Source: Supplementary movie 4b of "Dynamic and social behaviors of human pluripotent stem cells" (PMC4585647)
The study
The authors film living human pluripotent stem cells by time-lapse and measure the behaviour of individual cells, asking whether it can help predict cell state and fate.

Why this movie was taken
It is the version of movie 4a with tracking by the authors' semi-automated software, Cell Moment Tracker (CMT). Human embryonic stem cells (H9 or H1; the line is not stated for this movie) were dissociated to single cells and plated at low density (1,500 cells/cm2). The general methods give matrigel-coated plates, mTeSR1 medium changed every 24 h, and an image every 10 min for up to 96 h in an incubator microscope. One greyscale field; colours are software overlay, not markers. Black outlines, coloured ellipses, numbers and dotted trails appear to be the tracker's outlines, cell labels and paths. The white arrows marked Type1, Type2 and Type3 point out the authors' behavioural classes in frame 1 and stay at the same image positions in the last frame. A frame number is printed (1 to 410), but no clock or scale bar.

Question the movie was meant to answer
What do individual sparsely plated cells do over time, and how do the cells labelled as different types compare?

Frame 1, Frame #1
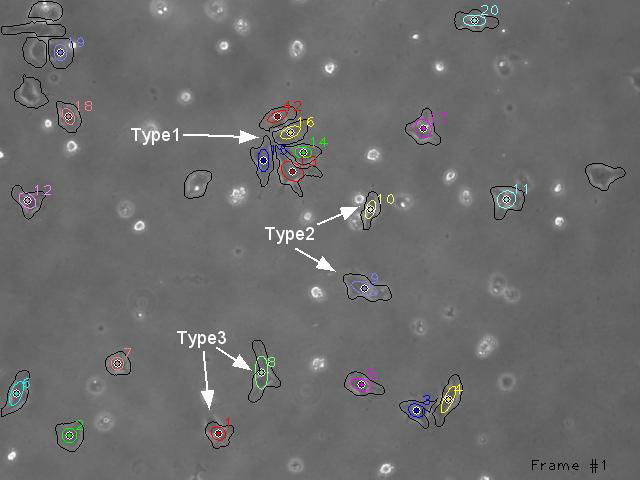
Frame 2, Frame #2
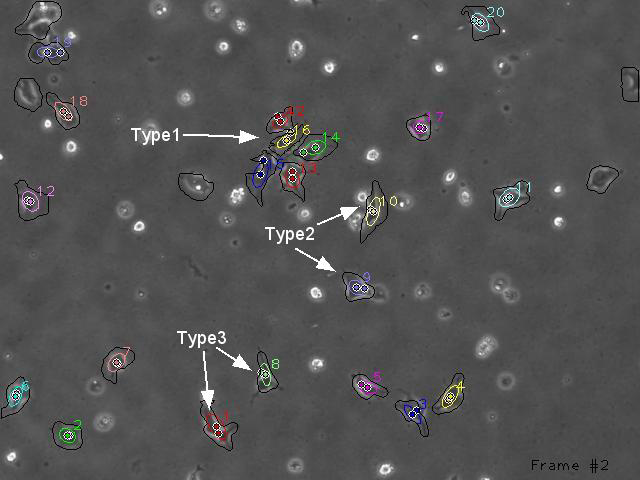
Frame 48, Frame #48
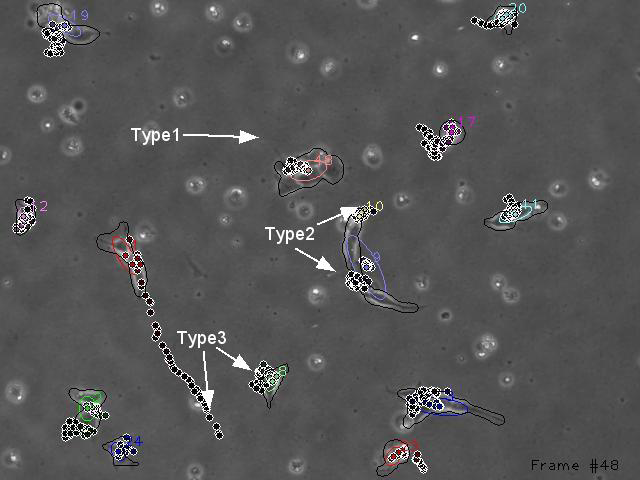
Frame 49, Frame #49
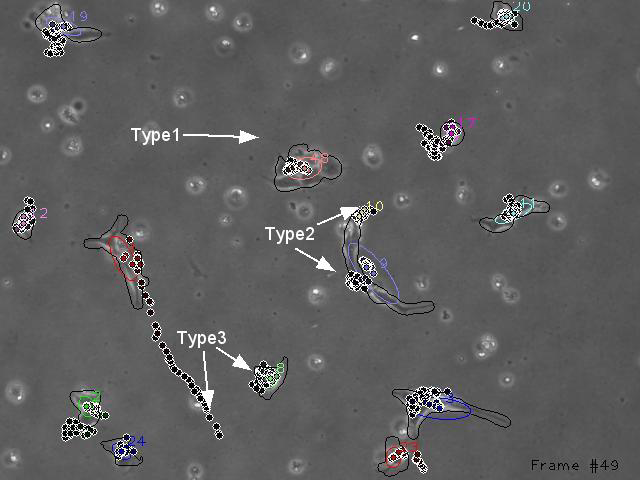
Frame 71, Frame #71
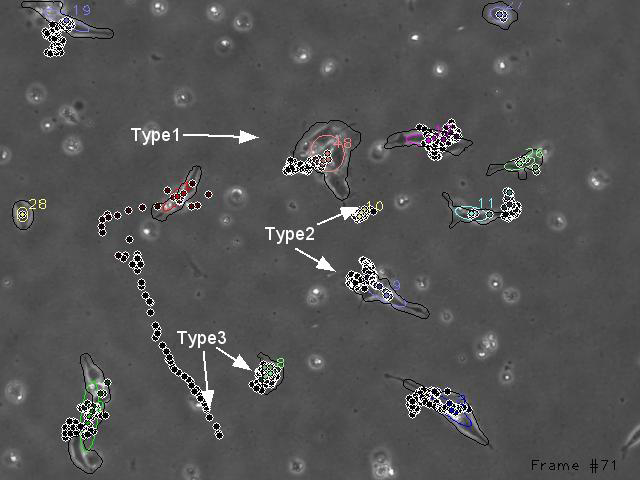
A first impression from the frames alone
A cell that stayed local for nearly 18 h gives two fast, opposite-moving daughters straight after division. Seen: the trail of cell 8 is a tight knot at its start site from frame 1 to about frame 106. After cleavage (notes: frame 110), its daughters are clearly apart by frame 117. Daughter 8 has crawled several cell lengths by frames 124-129, in an almost straight path, while 33 moves the opposite way. Cell 1 shows a partial inverse: a long straight run before division, then a reversing, shuttling daughter. Inference: mitosis may reset migratory state, for example by dissolving adhesions and imposing two opposed fronts, so motility is not a stable trait of a lineage. If so, motility scored before division would predict fate poorly. There are only two Type3 families here, so this is a lead, not a rule.

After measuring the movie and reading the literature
Some sister stem cells sprint apart after division
One isolated human embryonic stem cell jittered in place for about 18 hours and then gave two daughters that crawled apart at about twice its speed, but only 2 of 5 isolated divisions examined across three recordings scattered their daughters like this.

The broad idea fails first. If division reset motility in isolated human embryonic stem cells, sisters should usually run. They did so in 2 of 5 isolated divisions, both in the field shown in movies 4a and 4b. In movie 3a two sister pairs stayed attached, and in movie 6 a pair stayed joined for many hours, parted briefly and rejoined. Nor is division needed: before dividing, cell 1 covered 187 pixels in 12 frames, more than either daughter of cell 8 covered in the same time.

The event itself is real. Cell 8 spent about 18 hours in one place, extending and retracting, with a mean step of 9 pixels per frame but a net shift of only 18. She rounded by frame 108 and cleaved by 110. The daughters stretched along the division axis while still bridged, separated at 114 and crawled away at 17-18 pixels per frame. Each moved about 140 pixels in 12 frames, when five other linked objects moved 6-56. The raw movie, overlap between frames and stable debris exclude tracker error, a time gap or stage shift.

Cell 1 is not the inverse case. One daughter, without her own visible label, ran downwards at 21.5 pixels per frame, nearly straight; the other moved fast but reversed. A short burst followed by settling is seen only in daughter 8, because daughter 33 left the field.

The best reading is that division has variable outcomes: outward elongation sometimes passes into migration and sometimes leaves the pair together. Ordinary run-and-pause movement remains a strong rival. Adhesion, polarity, cell cycle and fate were not tested. The first reader's inference that motility is not a fixed lineage trait fits these two families, but mitosis as its cause is not supported.

The paper plots Type 3 tracks as knots with long runs (Fig. 2b-iii) and average speeds (Fig. 2d; Fig. S3c), without aligning movement to mitosis. Its Fig. 3g reports a bias towards neighbours, which may steer some runs. The nearest known result, in embryonic skin mesenchyme, describes fast persistent migration for about three hours after division and daughters displaced in opposite directions. What remains new is a small, inconsistent hESC example. The next test is to score every isolated division in the 48 fields for scattering or pairing, with speeds before and after and colony outcome.

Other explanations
1. Ordinary run-and-pause motility, with the run after division a coincidence or just one of many triggers (about 35%). For: cell 1 ran 187 px in 12 frames before dividing; 3 of 5 isolated divisions gave no scattering. Against: simultaneous opposite starts in cell 8.
2. Respreading and recoil alone (about 7%). For: first 1-3 frames are elongation. Against: movement lasts 10 or more frames after separation.
3. Guidance by other cells or debris (about 5%; may also add to the main reading). For: cell 1's running daughter reaches a cell group at 59-62; daughter 8 ends beside debris and another cell; the paper reports neighbour bias at low density (Fig. 3g, V test p = 0.0025). Not separable here.
4. Time gap, stage shift or tracker artefact (under 3%). A brightness jump falls at 111, but mask overlap there is 0.668 against a median 0.643, and debris shift is under 1 px; the raw movie agrees.
5. Culture-wide change (under 3%). 5 of 5 other linked objects did not speed up; few, and some may be dying or carry debris.

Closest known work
PMC10553821 (opened for passages) is nearest: mouse and chick dermal mesenchyme show about 3 h of rapid persistent migration after division, then long low motility, with daughters displaced in diametrically opposite directions in the model. Same: start, opposite directions, and settling in the one daughter followable here. Differs: embryonic tissue, many cells. Left as new: an hESC example of this, variable between divisions (2 of 5).
PMC5428844 (opened for passages): H9 cells at 1,500 cells/cm2 on Matrigel; single cells walk diffusively and daughters are tracked as pairs. Passages read give no mother-to-daughter jump.
PMC4110749 (opened for passages): hESC time-lapse; Brownian-like, superdiffusive and non-motile cells before division, which supports the ordinary-motility rival.

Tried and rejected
Rejected: mitosis as a general motility reset (2 of 5 isolated divisions); cell 1 as an inverse case; duplicate frames, time gap and stage shift. An automatic mitosis search returned mainly dying cells and debris, so divisions were picked by eye and are not a complete count. Not run: speed tracking in movies 3a and 6 (judged from image strips), movie 11 divisions, and mother-daughter speed correlation, since too few families exist. One division in contact with other cells (4a, frames 27-31) also did not disperse.

